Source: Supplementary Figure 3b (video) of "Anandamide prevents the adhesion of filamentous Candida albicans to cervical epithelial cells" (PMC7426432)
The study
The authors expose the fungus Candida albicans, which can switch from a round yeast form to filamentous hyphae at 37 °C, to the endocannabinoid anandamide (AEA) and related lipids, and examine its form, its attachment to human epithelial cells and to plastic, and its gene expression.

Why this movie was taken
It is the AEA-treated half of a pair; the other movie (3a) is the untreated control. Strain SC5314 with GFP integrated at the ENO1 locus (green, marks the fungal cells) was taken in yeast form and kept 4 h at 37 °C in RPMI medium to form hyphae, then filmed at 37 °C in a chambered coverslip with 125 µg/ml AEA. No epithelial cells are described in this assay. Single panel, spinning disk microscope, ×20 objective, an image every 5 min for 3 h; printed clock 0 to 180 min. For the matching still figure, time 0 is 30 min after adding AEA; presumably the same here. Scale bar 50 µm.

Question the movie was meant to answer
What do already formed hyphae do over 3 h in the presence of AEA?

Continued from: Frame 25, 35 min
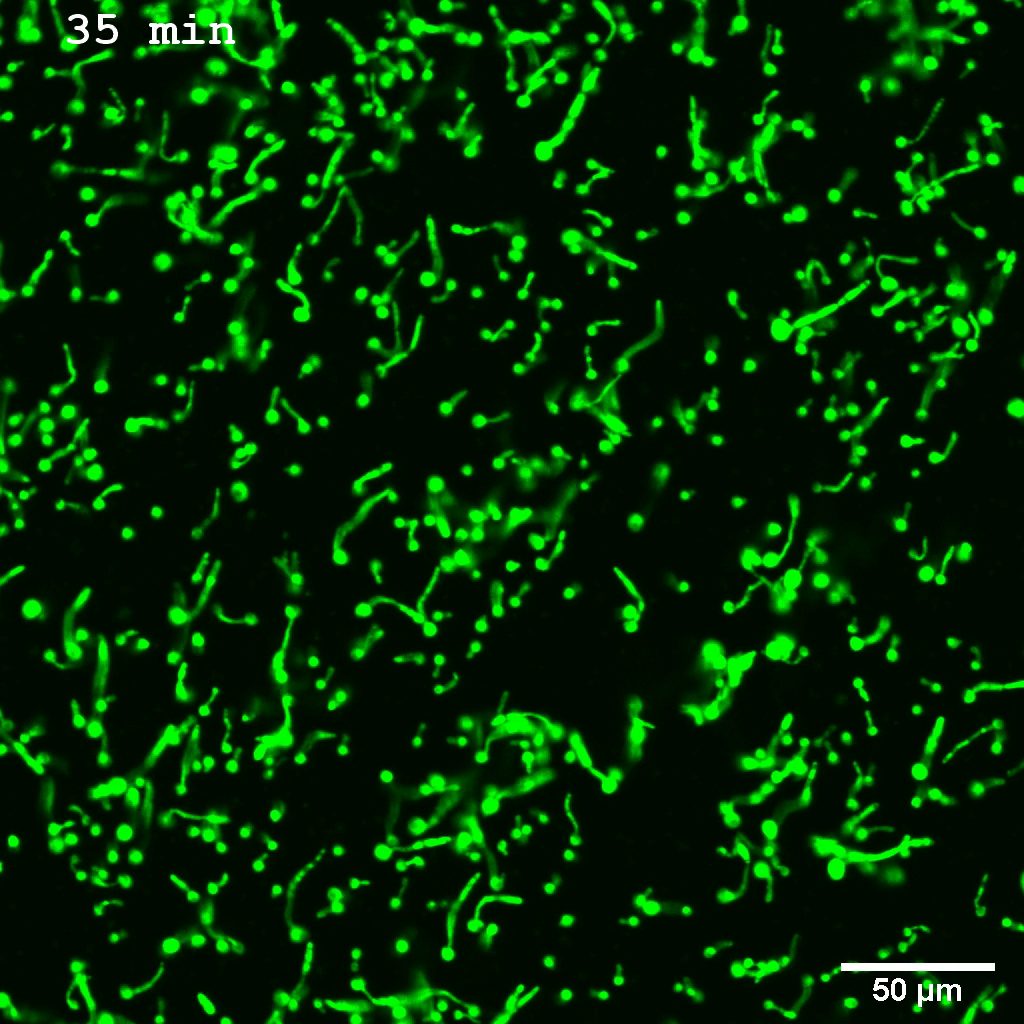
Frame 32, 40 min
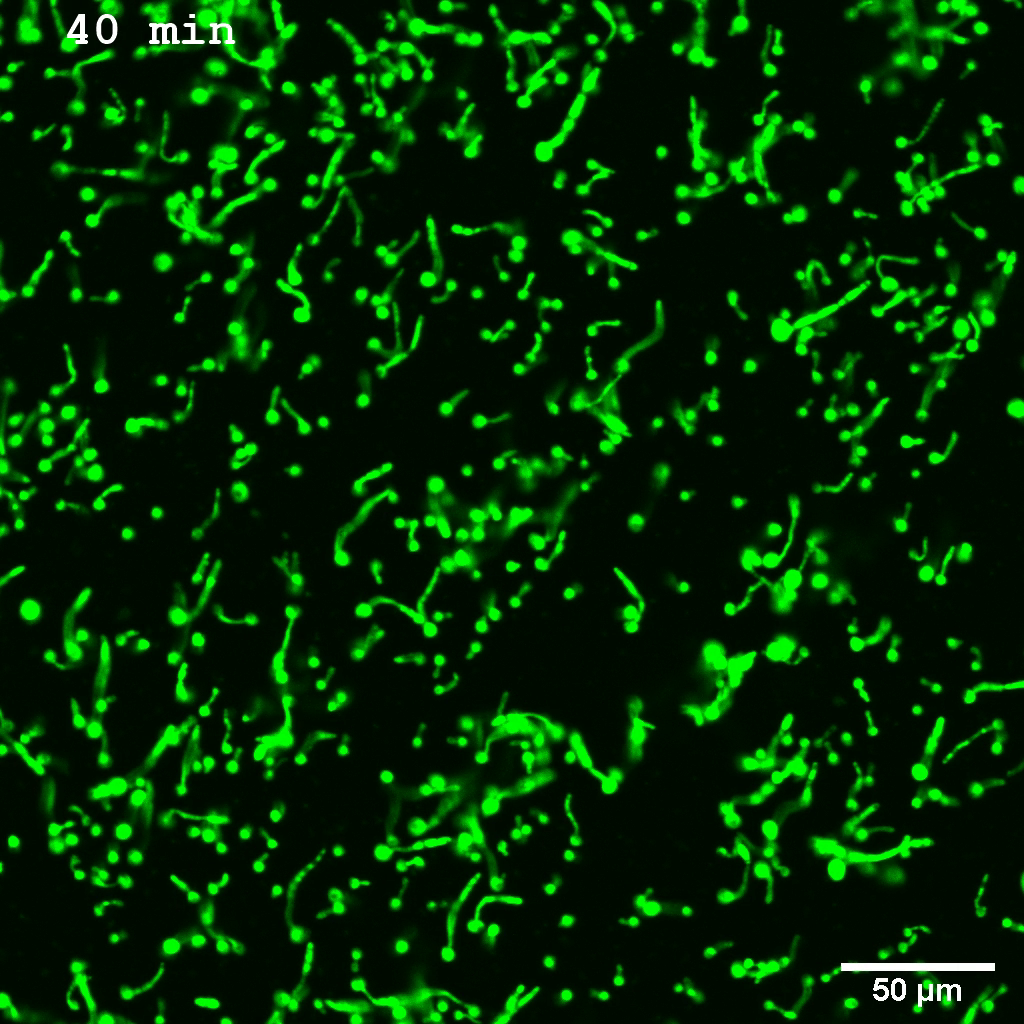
The C. albicans population is no longer uniformly stalled, although most filaments still are. A few slender tubes now end about 1.5 µm farther from fixed mother cells than at 15 min, including the oblique tube above the central clump and one beside a paired filament at the left. The gains are even and very small, perhaps 0.05-0.1 µm/min, so they are only the first hint of resumed tip extension, and a tube sinking slightly into focus could mimic them. The isolated beaded hypha, its curved neighbours and the filament pair sharing a mother cell keep their tips and bends to within about 1 µm, when typical extension would have added 8-16 µm.

Settling has almost stopped, and a few cells still move passively. The elongated cell near the lower edge that shifted earlier has now pivoted from oblique to nearly horizontal without lengthening, so it is probably poorly anchored. One short tube among the central cells has largely left the plane, and a blurred body has appeared in the crowded group to the right. I see no clear bud. Nothing here shows whether AEA causes the long pause.

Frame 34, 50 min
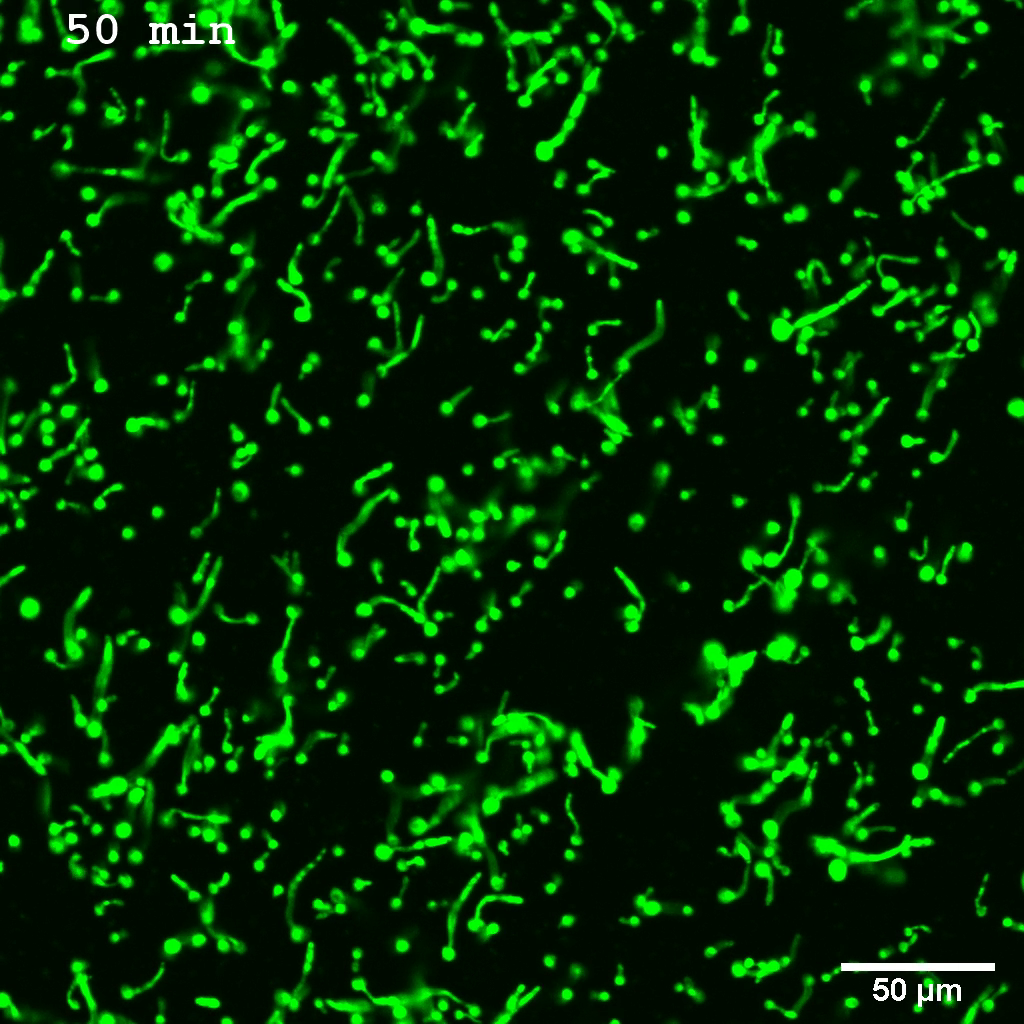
Some C. albicans tips are growing again, slowly. Followed over 10 min, the oblique tube above the central clump gained about 1.3 µm, and several other short tubes gained 0.3-0.9 µm, typically 0.07 µm/min. Their mother cells and older bends stayed fixed while only the far end advanced, and the steps follow those of the previous interval, so renewed tip extension fits better than filaments tilting into focus. At roughly a quarter of the usual rate or less, secretory vesicles are probably reaching these tips again but in short supply.

The recovery is selective. The flat beaded hyphae, the curved filament by the central clump and the filament pair meeting at a mother cell keep their tips and bends to within about 1 µm, whereas typical rates would have added 10-20 µm by now.

One oblique hypha in the central clump faded within the first 5 min and stayed faint, while the round cells around it held still, so it probably tilted or drifted out of plane. A few small cells appeared in gaps too abruptly to be buds and probably settled. Most cells keep even GFP, so widespread lysis still looks unlikely.

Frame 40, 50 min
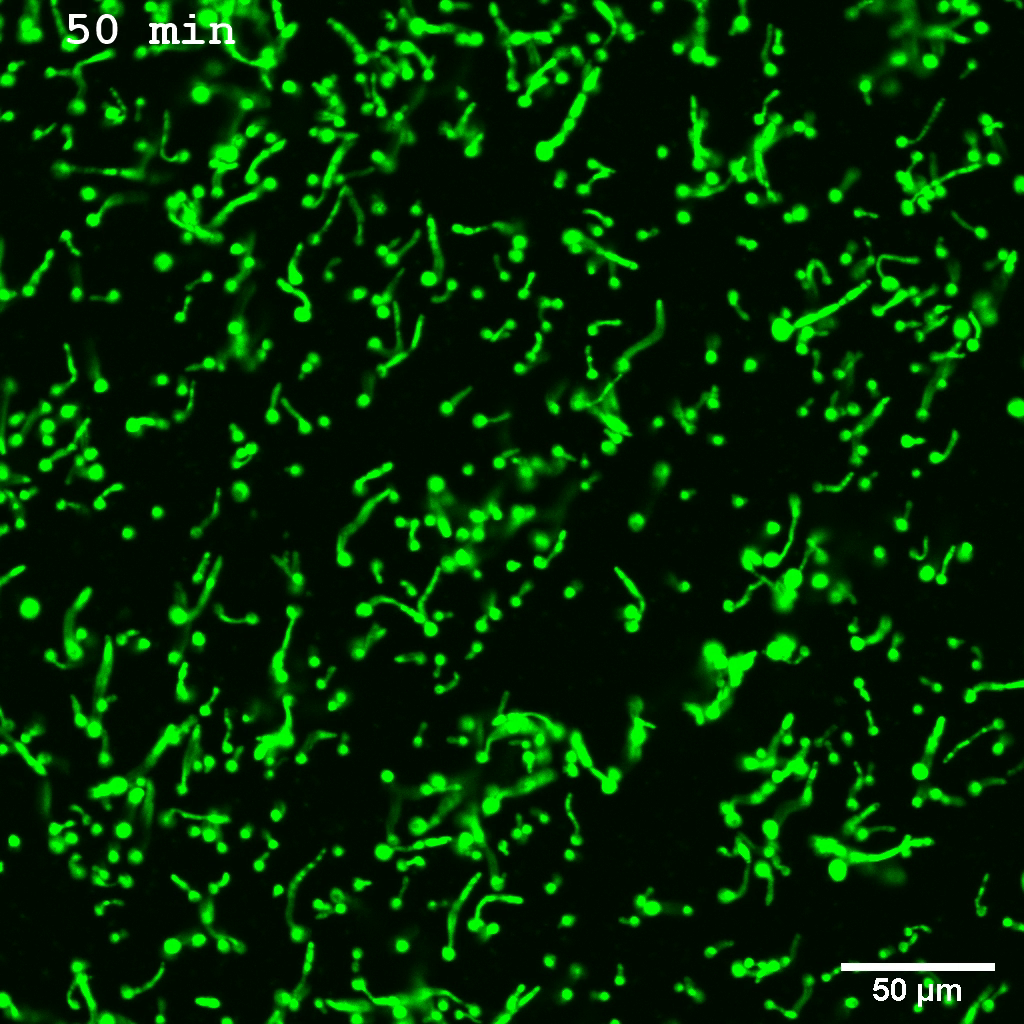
The fungus has had no time to act: the printed clock still reads 50 min, and every C. albicans mother cell, beaded hypha and tilted tube keeps its place and length, including the short tubes that had just begun to lengthen and the loosely held cells that pivoted earlier, so this is the same time point held on screen. It adds nothing to the case for slow extension in some tubes, arrest in the flat hyphae or stable attachment, which still rests on the real intervals up to 50 min.

The cells in the gaps look evenly filled with GFP, with no texture that would suggest vacuolated or stressed cytoplasm.

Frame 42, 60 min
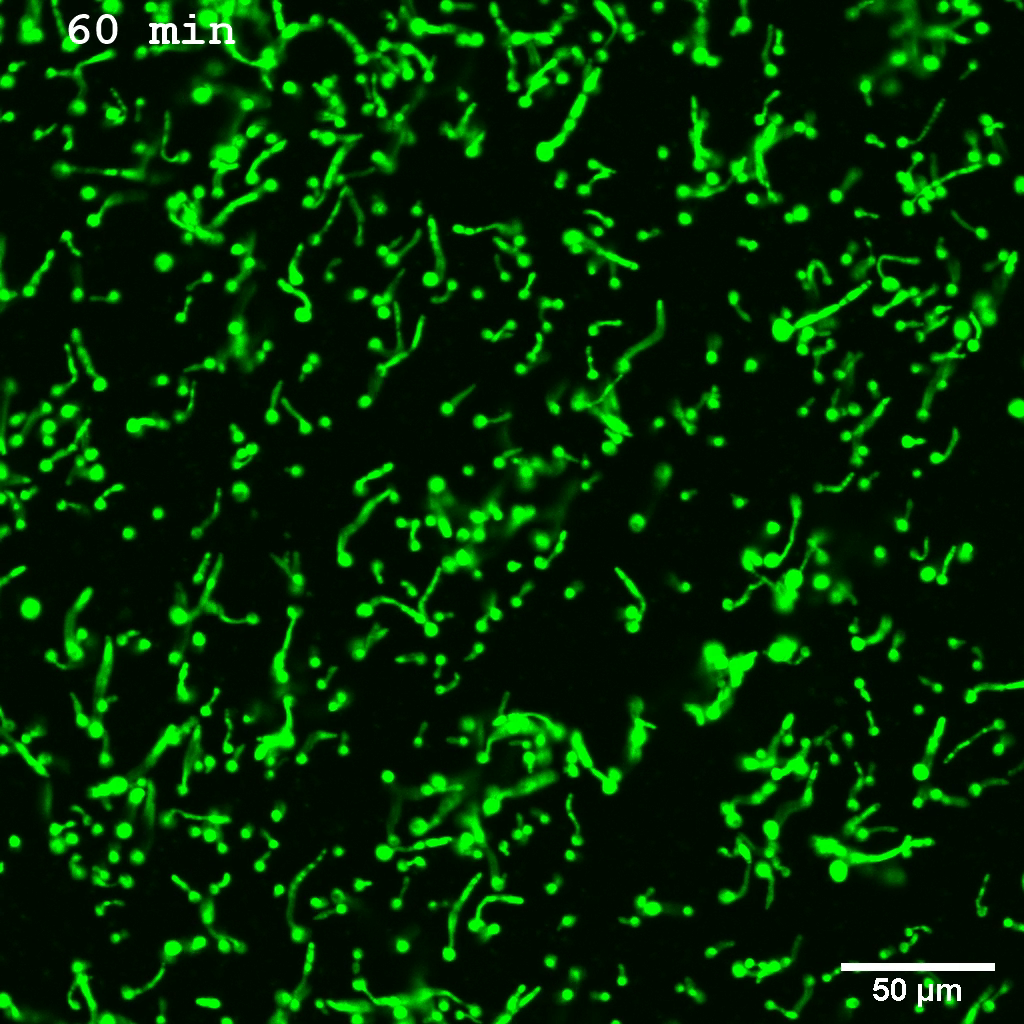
Two different things lengthen *C. albicans* filaments in view here: a hypha lying down, and slow tip growth. Near the left edge, a mother cell that had only a blurred, upward-tilted tube now shows a sharp, beaded filament about 18 µm long. The mother cell stayed in place, so the tube probably pivoted around a held base until it reached the imaged plane. Building that length in 10 min would need about 1.8 µm/min, far above typical extension. This supports the earlier reading that many apparently short cells carry longer, foreshortened filaments.

The slender tubes that began to extend behave differently. They gained another 0.2-1.2 µm, in even steps and with their bases fixed, which is what tip secretion at about 0.07 µm/min would give. A few cells now show a faint new tube. One lies on a round cell in the crowded right half of the field that bore only a short nub before, so new polarity sites are probably being used too.

The flat hyphae keep their tips and bends to within about 1 µm, whereas typical growth would have added 12-24 µm since the start. I see no clear bud, and the filaments retain GFP.

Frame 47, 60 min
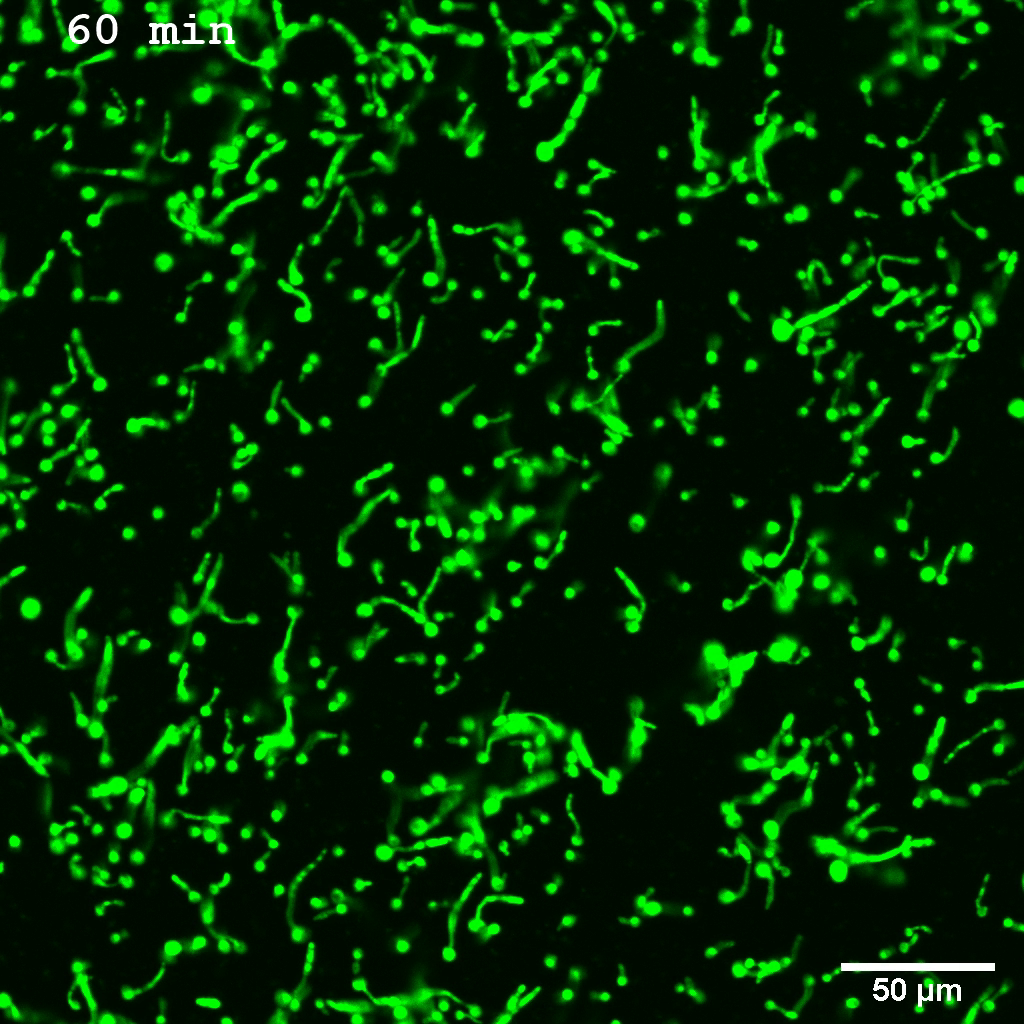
The fungus has had no time to respond here: the printed clock still reads 60 min, and the *C. albicans* mother cells, beaded hyphae and blurred, upward-tilted tubes keep their places and lengths, so this is the same time point held on screen. The sharp filament near the left edge that I read as having pivoted into the imaged plane is unchanged too, which cannot test that reading, and neither are the slowly lengthening tubes any longer.

The stillness adds nothing to the evidence for slow extension in some tubes, arrest in the flat hyphae, stable contact with the surface or survival under AEA. Those readings still rest on real intervals up to 60 min, and whether AEA is responsible for the slowness still depends on the untreated control.

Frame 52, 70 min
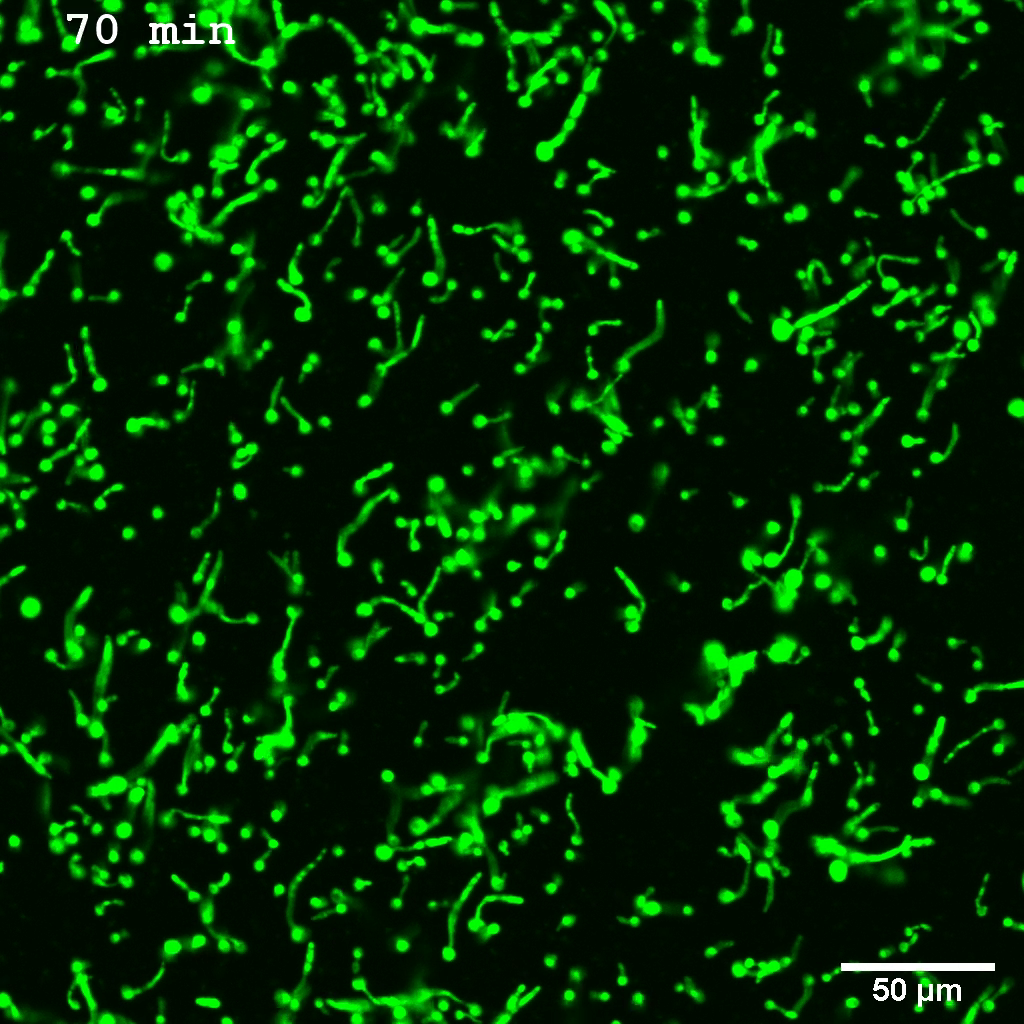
A subset of *C. albicans* tubes keeps extending slowly, now a little faster. Over 10 min the followed short tubes gained 0.2-1.3 µm, typically 0.08 µm/min, and the best reached about 0.13 µm/min. Their mother cells stay put and the new length is thin and dimmer than the older part, as expected when a tip lays down new tube. Because isolated and crowded tubes lengthen alike and in different directions, drift or a change of focus cannot explain all of them. Growing tips must be making ATP and secreting wall, so these cells are alive.

Other cells move passively. At the left of the field, one mother cell stayed fixed while its oblique tube swung about 3 µm at the far end and came into sharper focus at a length of about 19 µm, so it pivoted about a held base. In the crowded group at lower right, an elongated body has shifted or rotated by a few micrometres while most of its neighbours stayed in place.

The flat, isolated hyphae still keep their tips, bends and dim gaps to within about 1 µm, though typical extension would have added 14-28 µm over 70 min. I see no return to yeast-like budding. For these arrested hyphae, GFP retention cannot distinguish living cells from dead, intact ones.

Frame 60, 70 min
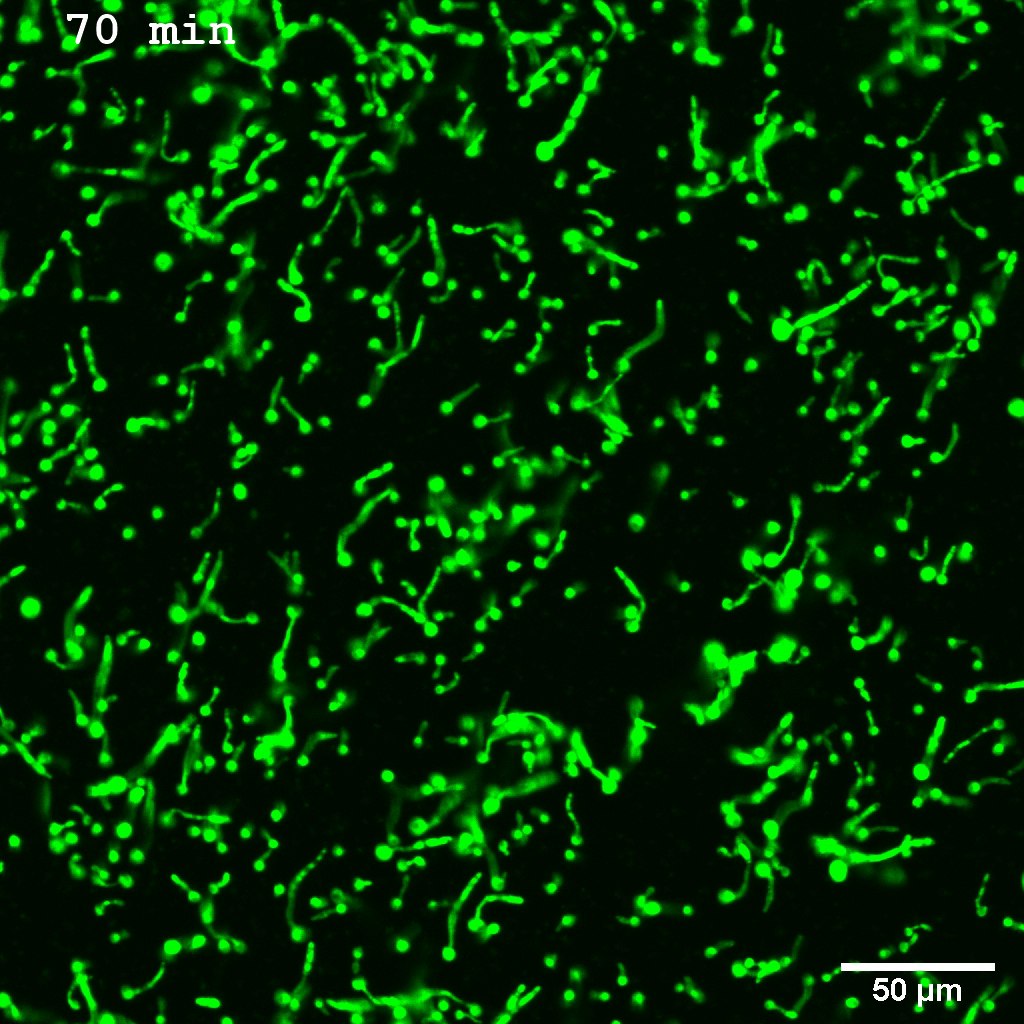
The fungus has had no time to act here: the printed clock still reads 70 min, and every *C. albicans* mother cell, beaded hypha and tilted tube keeps its place, length and GFP pattern, so this is the same time point held on screen. The slowly extending tubes and the loosely held cells, such as the pivoted tube at the left and the elongated body in the crowded group at lower right, are unmoved, as expected if nothing new was recorded.

The stillness adds nothing to the case for slow growth in some tubes, arrest in the flat hyphae, firm attachment or survival under AEA. That case still rests on real intervals up to 70 min, and the benchmark growth rate is taken from other work, so the untreated control remains the proper comparison.

